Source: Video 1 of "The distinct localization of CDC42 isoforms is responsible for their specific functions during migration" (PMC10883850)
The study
The authors work with primary rat astrocytes and neural precursor cells, which naturally express two splice forms of the small G protein CDC42: the ubiquitous form (CDC42u, first described as placental) and the brain form (CDC42b). The two differ only in their carboxy-terminal sequence, which includes the lipid-modified CAAX motif. The authors compare the two forms in cell migration and other cell functions.

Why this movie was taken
No isoform-specific antibody was available for imaging, so tagged forms were expressed by microinjecting DNA and filmed after a short time to keep levels low. The text describes these astrocytes as non-migrating. The same field is shown twice, in greyscale: left, mCherry-CDC42u (labelled Cherry-PlCdc42); right, GFP-CDC42b (labelled GFP-BrCdc42). Brightness reports the amount of each tagged protein. Spinning disk confocal, one image every 10 s, 12 min 20 s in total; the printed clock reads min:s. Scale bar 10 µm.

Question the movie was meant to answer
Where in the cell is each tagged CDC42 form found, and does its distribution change over the recording?

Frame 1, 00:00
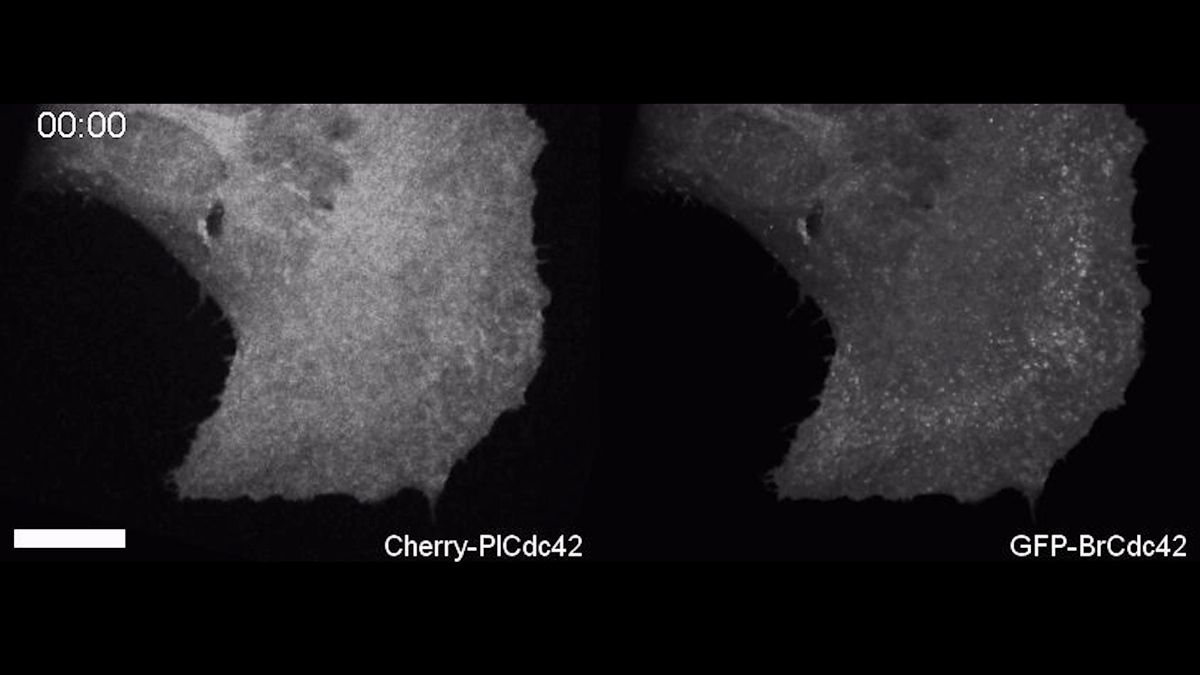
An astrocyte spread flat on its substrate is carrying both CDC42 splice forms, and at the start they are already distributed differently. CDC42 is a GTPase switch that, when GTP-bound on membranes, drives actin assembly, polarity and vesicle traffic. Its C-terminal tail helps set which membranes it joins. From other work, CDC42u is geranylgeranylated and can be kept soluble by RhoGDI, whereas CDC42b can also be palmitoylated, which favours membrane retention (PMC9868626). With both forms in one cell, any difference in location should mainly reflect those tails, although the two tags and expression levels also differ.

CDC42u fills the cytoplasm as a fairly even haze, consistent with a large soluble pool. CDC42b has a weaker haze but stands out on about 200 small puncta in a band 4 to 9 µm behind the broad free edge. These are probably vesicles or endosomes, though no organelle marker confirms it. Averaged over the puncta, CDC42b is 38% brighter than its surroundings and CDC42u only 8%, so CDC42u is scarce there but not absent. Both forms also brighten beside the probable nucleus, on the side facing the free edge; this could be Golgi or simply thicker cytoplasm. Short, thin spikes, filopodia or retraction fibres, project from the margins. One frame cannot show whether the puncta move, and brightness reports protein amount, not GTP loading.

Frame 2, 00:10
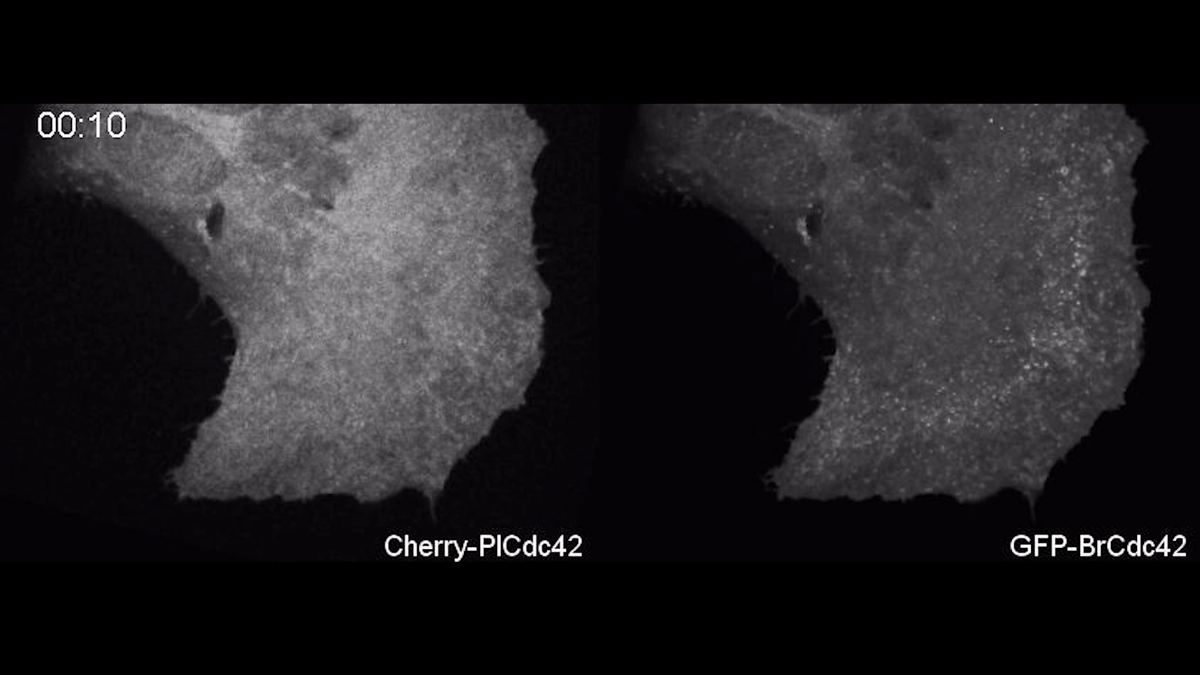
Over these ten seconds the astrocyte holds its shape: both the concave margin and the broad free edge stay in place, and the same short spikes remain on the concave side, as expected for a non-migrating cell over so short a time. The two CDC42 forms also keep their separate distributions, with CDC42u mostly a diffuse haze and CDC42b concentrated on puncta behind the free edge.

The CDC42b puncta are mostly the same ones in the same places. About four in five can be paired with a neighbour less than half a micrometre away in the earlier image, far more than chance overlap would give. The vesicles they probably mark are therefore held nearly still, perhaps tethered or caught in the cytoskeleton, and are not streaming toward or away from the edge. The rest may have moved further, or passed in or out of the thin confocal plane. CDC42b thus looks bound to a stable population of membranes, although individual molecules could still exchange.

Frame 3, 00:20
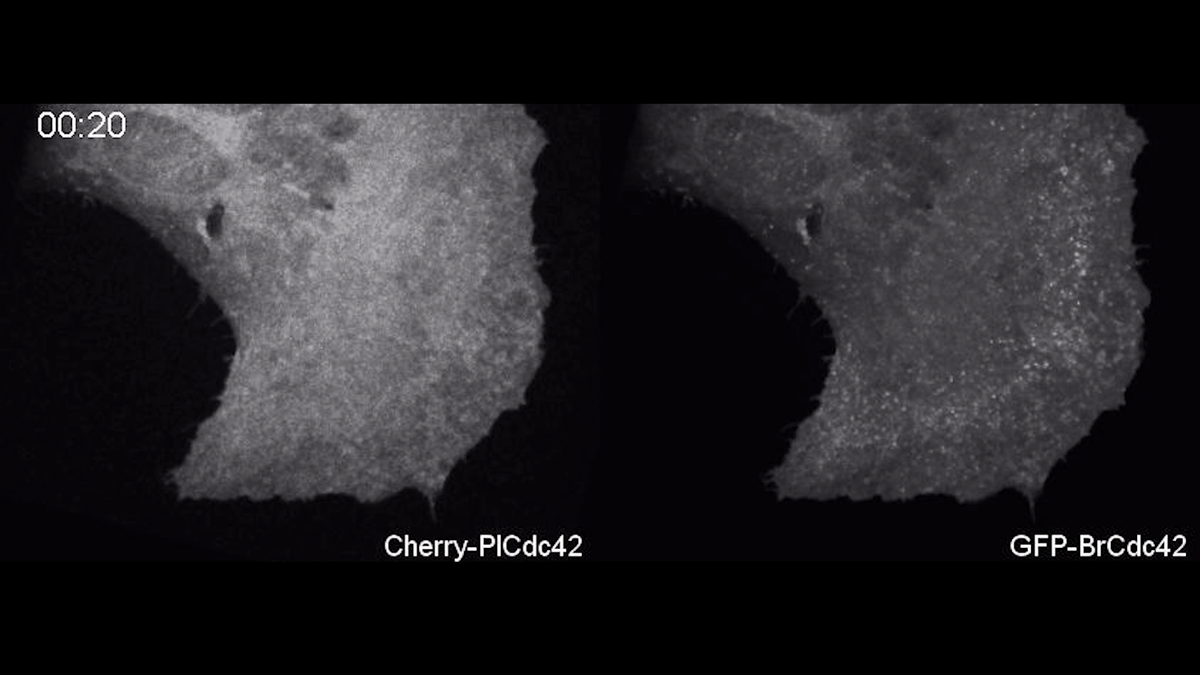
The astrocyte did not visibly reorganise over these ten seconds. Its margins hold, the same thin spikes persist on the concave side with faint CDC42u signal inside them, and CDC42b puncta still crowd the band behind the free edge. The fine grain in the CDC42u haze changes everywhere at once, which is mostly camera noise and not protein redistribution.

One stable feature helps in reading the two signals. Near the concave margin, a small oval region about 3 µm long excludes both forms and is bordered on one side by a bright rim that both share. It is probably a vacuole or a gap through the thin cell sheet, with the rim being folded membrane or thicker cytoplasm. Because both forms brighten there, the rim probably reflects local membrane or cell volume more than isoform-specific recruitment.

The CDC42b puncta differ. CDC42u does rise at the same spots, but on average by about 9% over its surroundings against 37% for CDC42b. Local thickness would lift both in proportion, so CDC42b must be enriched on these membranes, while CDC42u is there at most as a small pool.

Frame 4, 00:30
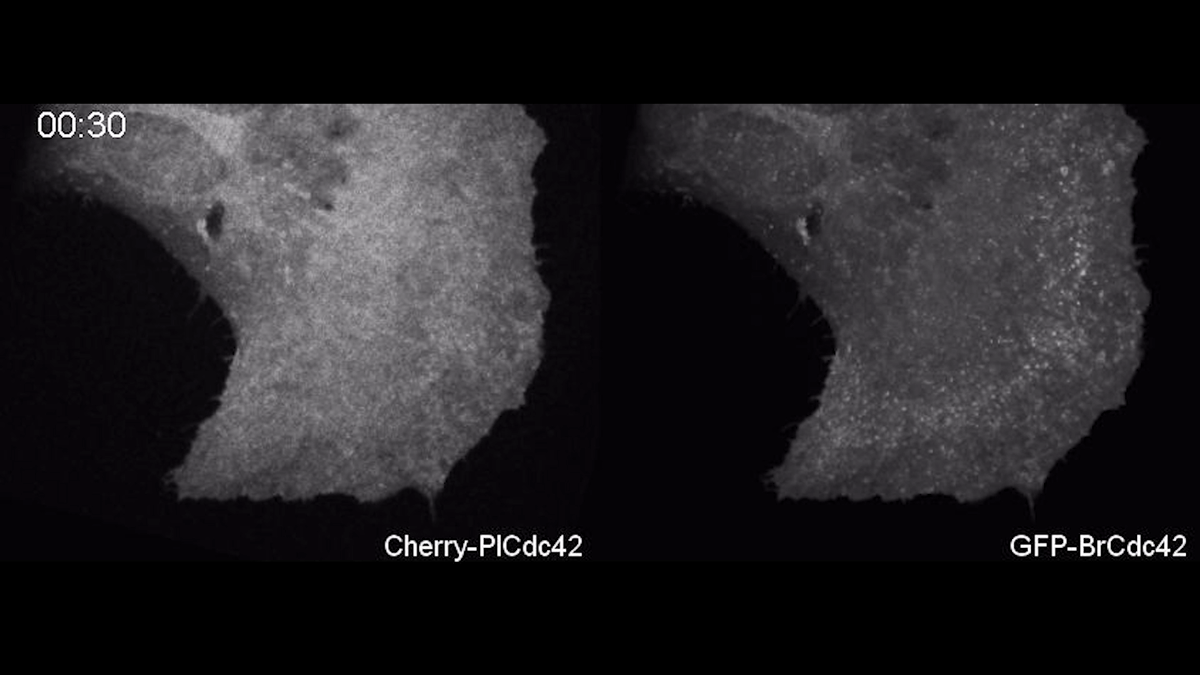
The astrocyte again shows no net reorganisation. Its concave margin and spikes hold, CDC42u remains a broad haze, and CDC42b stays concentrated on the puncta behind the free edge. Half a minute of this argues against any rapid shift of either form between cytosol and membranes, although a steady pattern could still hide fast exchange of individual molecules.

CDC42u is not perfectly uniform. Near the oval gap, a short rod-like streak beside darker patches is still present but looks fainter and more broken than ten seconds ago, and CDC42b shows a weak counterpart. It is probably a membrane fold or elongated compartment shifting slightly through the confocal plane, though the change is close to the noise. The darker patches persist in both signals, so they are probably organelles or vacuoles that exclude cytosol, or locally thin cytoplasm, and not sites where one isoform is selectively lost.

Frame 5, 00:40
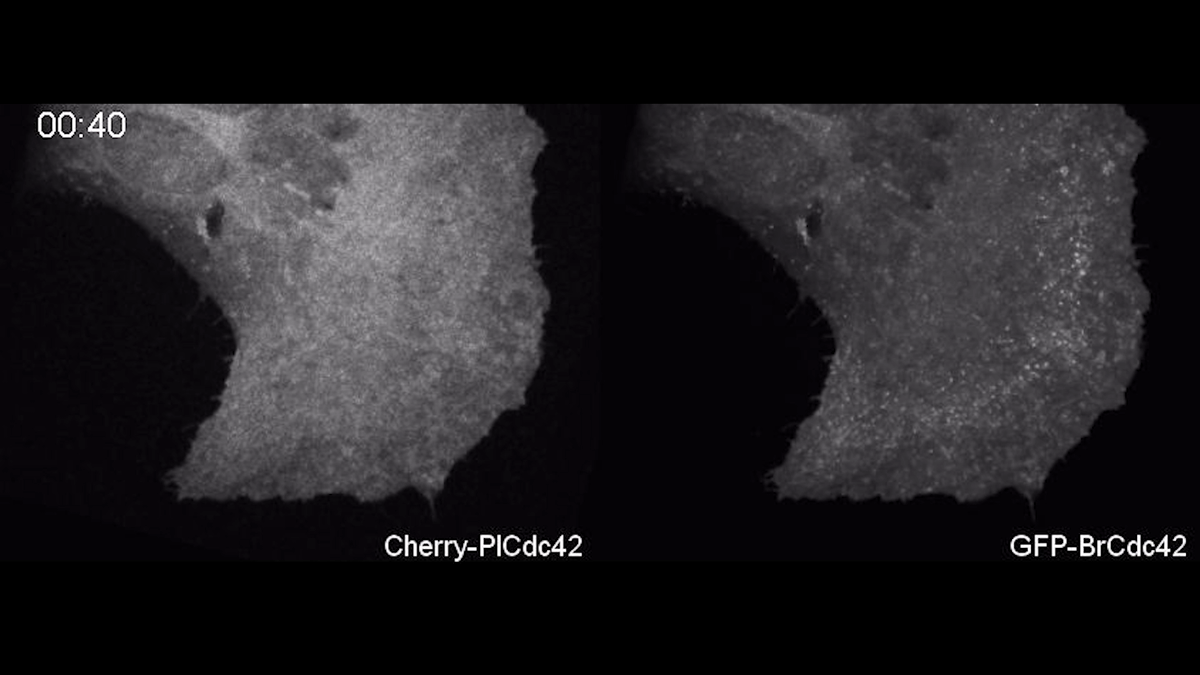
The astrocyte has not reorganised over these ten seconds. Its margins and concave-side spikes hold, and CDC42b puncta still fill the same band behind the free edge while CDC42u stays mostly diffuse.

The rod-like streak near the oval gap is clear and continuous again in CDC42u, with a faint counterpart in CDC42b. Its apparent breaking up in the last note was therefore a passing fluctuation, not disassembly. The neighbouring dark patch also looks better defined in both signals, which fits a slight change in focal plane or cell height. A shared structure such as a membrane fold, an elongated organelle or a ridge of cytoplasm would behave this way, whereas recruitment of one isoform would not.

The CDC42u haze looks slightly dimmer across the cell. With no matching gain at any membrane, bleaching or focus is a likelier cause than protein moving out of the cytosol.

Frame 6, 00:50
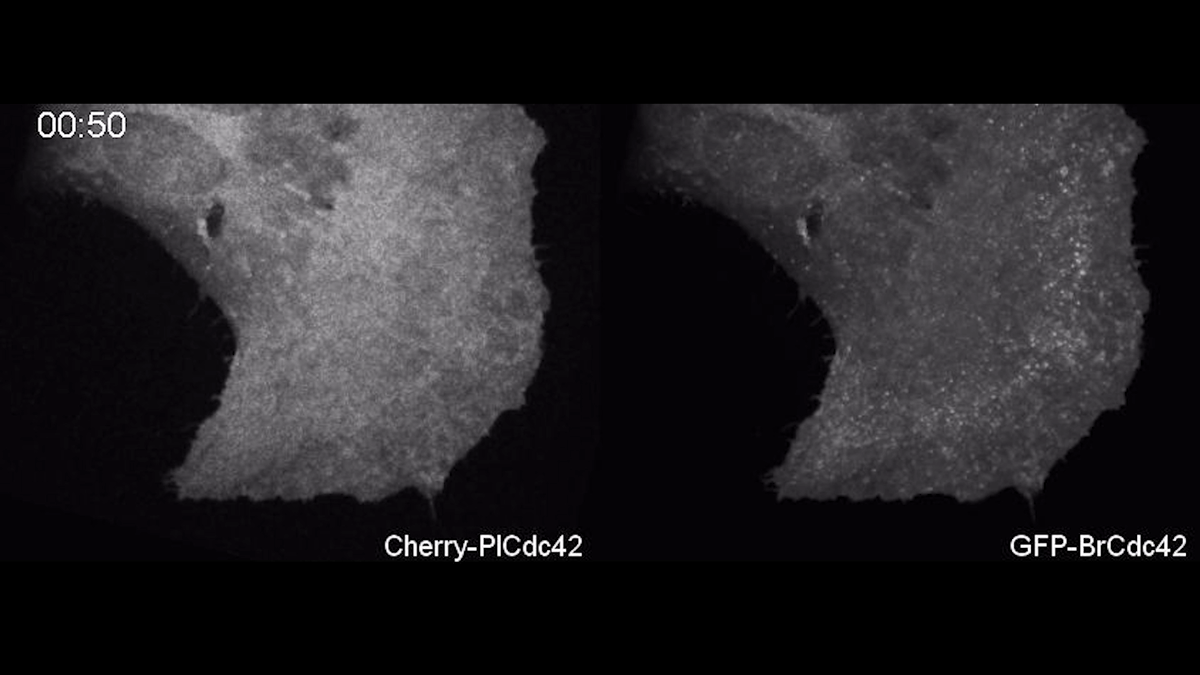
The astrocyte is still holding a steady state: its margins and concave-side spikes are in place, CDC42u remains mostly diffuse, and CDC42b still marks the puncta behind the free edge. The CDC42u haze is about 4% brighter than ten seconds ago, so the dimming in the last note was probably fluctuation in focus or illumination, since bleaching would not normally recover.

The rod-like streak keeps its position and length, which supports a stable fold or elongated compartment. The rim beside the oval gap looks more compact, but the gap has neither opened nor closed, so this is not evidence of membrane remodelling.

The CDC42b puncta again keep their places. Most shift by less than a tenth of a micrometre in ten seconds, with no shared direction toward the margin or the cell centre. That fits vesicles tethered or jostling locally and not coordinated transport, although a few fast movers could escape ten-second sampling.

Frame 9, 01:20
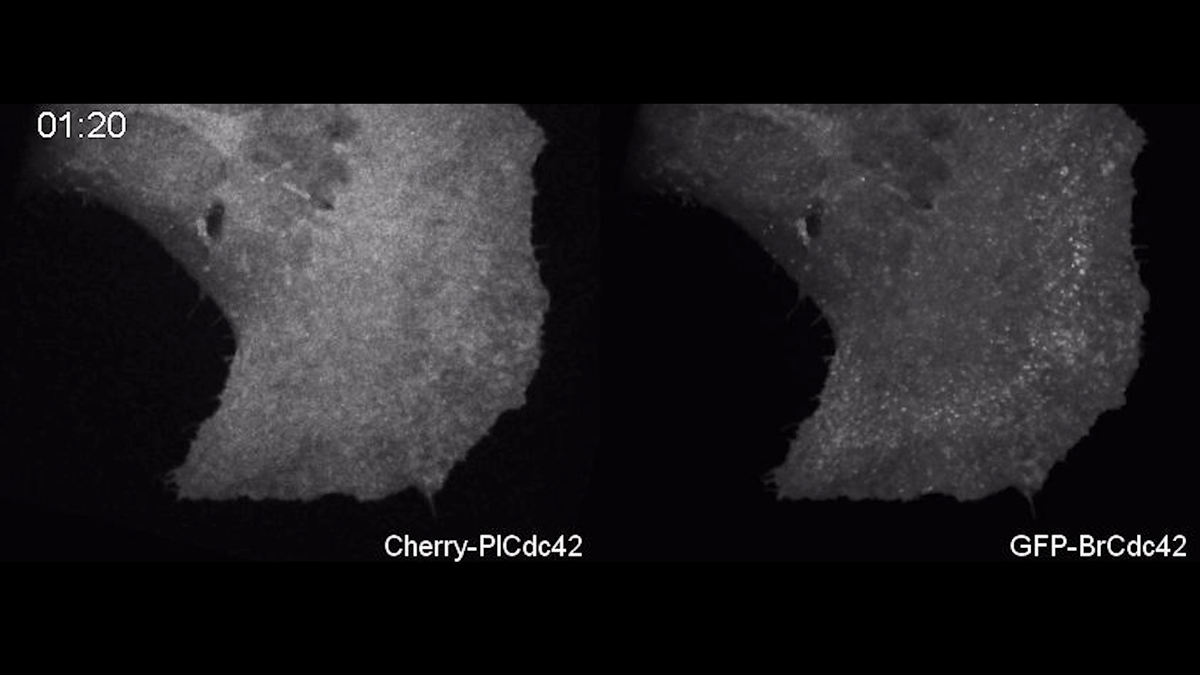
The astrocyte holds its overall steady state for another thirty seconds: the margins and concave-side spikes stay put, CDC42u remains mostly diffuse, and the CDC42b puncta stay banded behind the free edge without net movement toward the margin or centre.

The one local change is in CDC42u near the rod-like streak, where a second, thinner line now joins two small bright spots. The spots were at least partly visible earlier, but the line is clear only at 01:20. One of the spots seems to have a CDC42b counterpart. CDC42u may be marking a membrane tubule or narrow fold that has formed or moved into the confocal plane. CDC42 is linked to tubular endocytic carriers in other cells, but nothing here identifies this structure. The original rod is also sharper, so a small focus change could explain both, and the line must persist before it counts as CDC42u recruitment.

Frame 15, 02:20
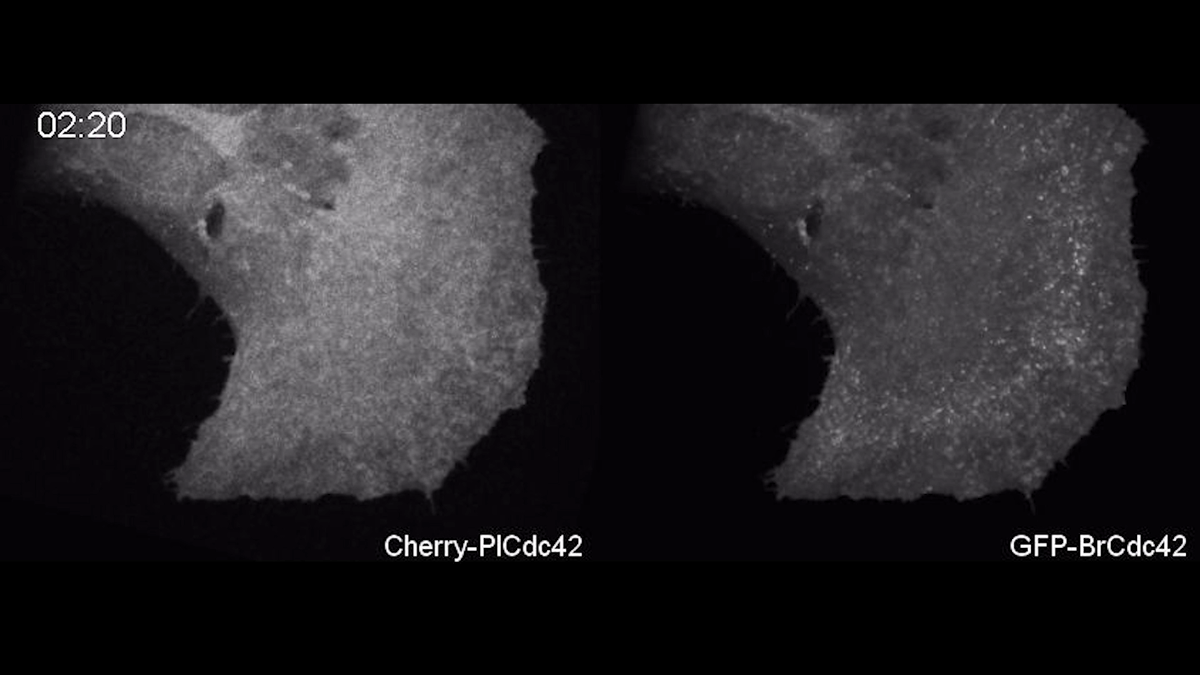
The astrocyte keeps the two CDC42 forms in the same separate distributions for another minute: CDC42u remains mostly diffuse, while CDC42b marks puncta in the band behind the free edge. Most puncta can be followed from one image to the next and stay nearly in place, so the band is steady because its members barely move, not because opposing traffic balances.

The thin CDC42u line seen at 01:20 fades within ten seconds but is about as strong again at 01:50 and 02:10, near the noise each time. Its end spots and the neighbouring rod persist. A faint standing link between the spots, such as a fold or a row of small membranes, fits this better than a tubule that formed and vanished.

The cell body holds its outline, but its fine projections change. The spike at the lower edge has drawn back by roughly 0.7 µm in both signals since the start, gradually, as expected for actin-driven retraction. Beside the oval gap, a stub about half a micrometre long now points from the rim toward the concave margin in both forms, where there was none at the start.

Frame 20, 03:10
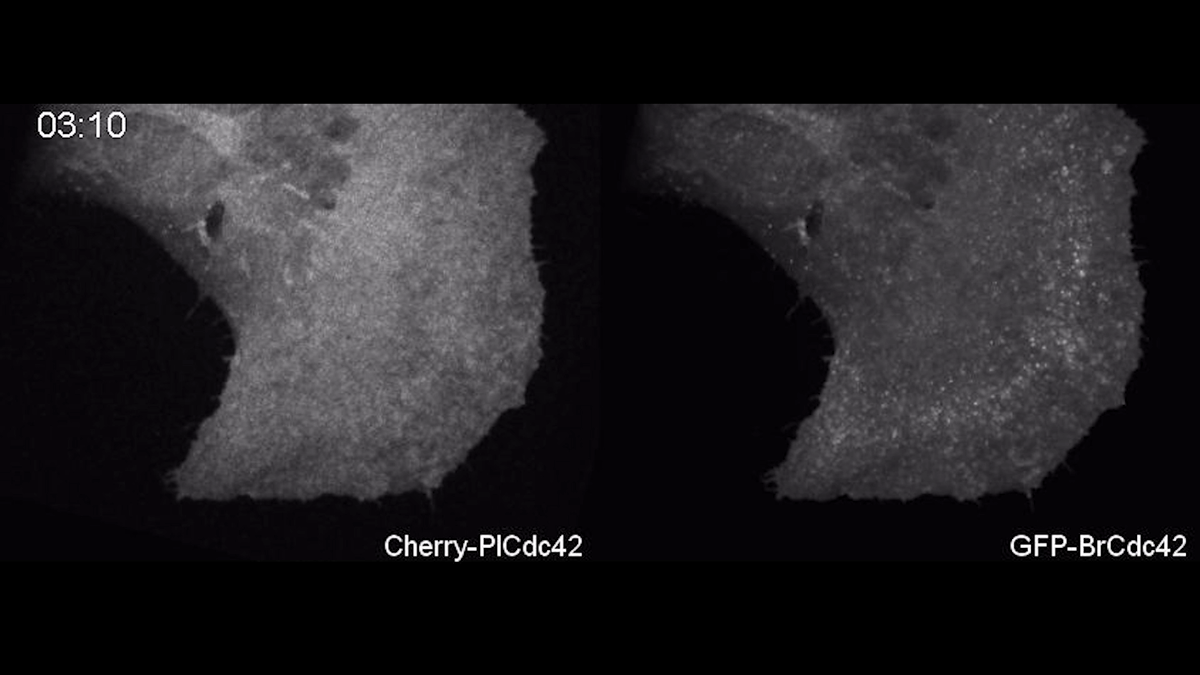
The astrocyte keeps its outline, and the two CDC42 forms stay in their separate distributions, but the membrane beside the oval gap is growing a projection. The stub on the gap's rim lengthens toward the concave margin from about 0.7 µm at 02:30 to 1.4 µm at 03:10 in CDC42b, and CDC42u follows it. Growth in both signals over several frames points to a real structure, a shared fold, small ruffle or filopodium-like protrusion, and not a site that recruits only one form. Actin assembly is the likely engine, though no actin marker shows it.

Deeper in the cell from the gap, a few short CDC42u streaks stand out at 03:00 and 03:10. They have been in the same places since the start and CDC42b marks them weakly too, so they are not newly formed. They are probably standing folds or small membranes that noise hides in some frames, and they are not evidence of CDC42u activation.

The CDC42b puncta remain banded behind the free edge, so this local change leaves their overall distribution intact.

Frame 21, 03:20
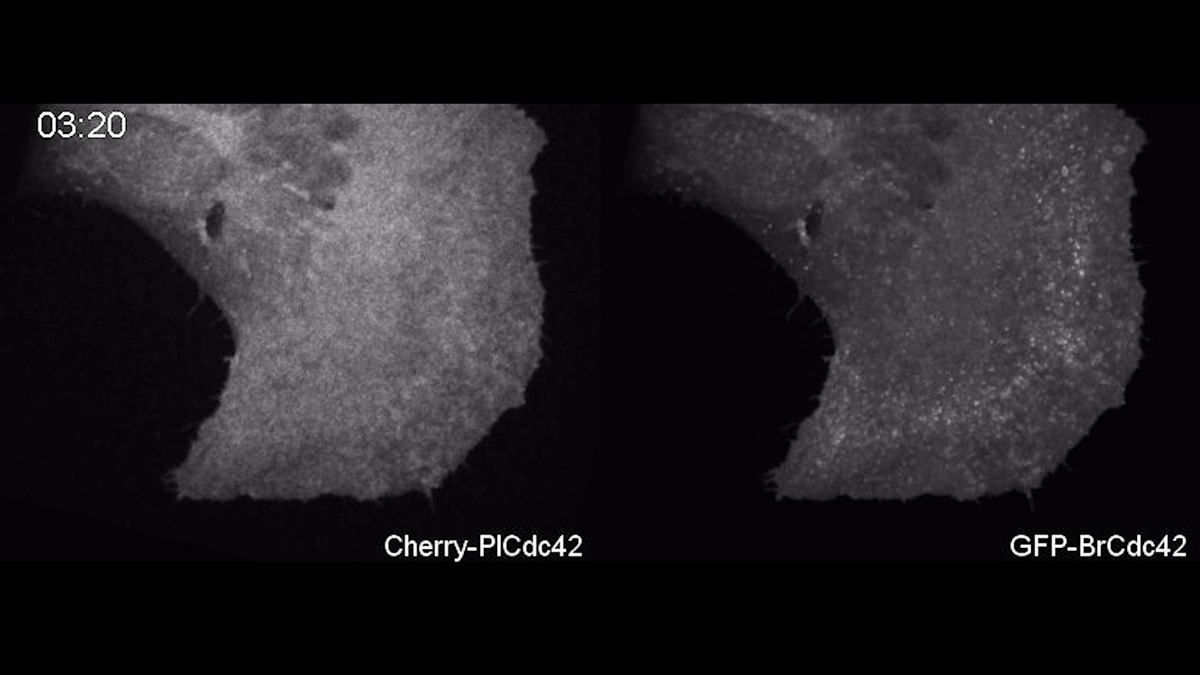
The projection beside the oval gap dips briefly, while the astrocyte's outline and the separate distributions of the two CDC42 forms hold. In CDC42b the spur shortens from about 1.4 to 1.0 µm, and in CDC42u only a stub stands clear of the haze. The rim itself keeps its brightness in both signals. Because both forms lose the spur's far end together, its tip has probably pulled back or tilted out of the confocal plane, and neither isoform has been released from the membrane. One frame cannot tell a pause from the start of a collapse.

Of the short CDC42u streaks deeper in the cell, the one nearest the gap is the clearest, and the others are still detectable, only less distinct. This is the frame-to-frame variation expected for weak signal over a bright haze and does not show CDC42u leaving membranes. The long rod beside the darker patches is unchanged, so there is no general loss of focus. CDC42b puncta stay banded behind the free edge.

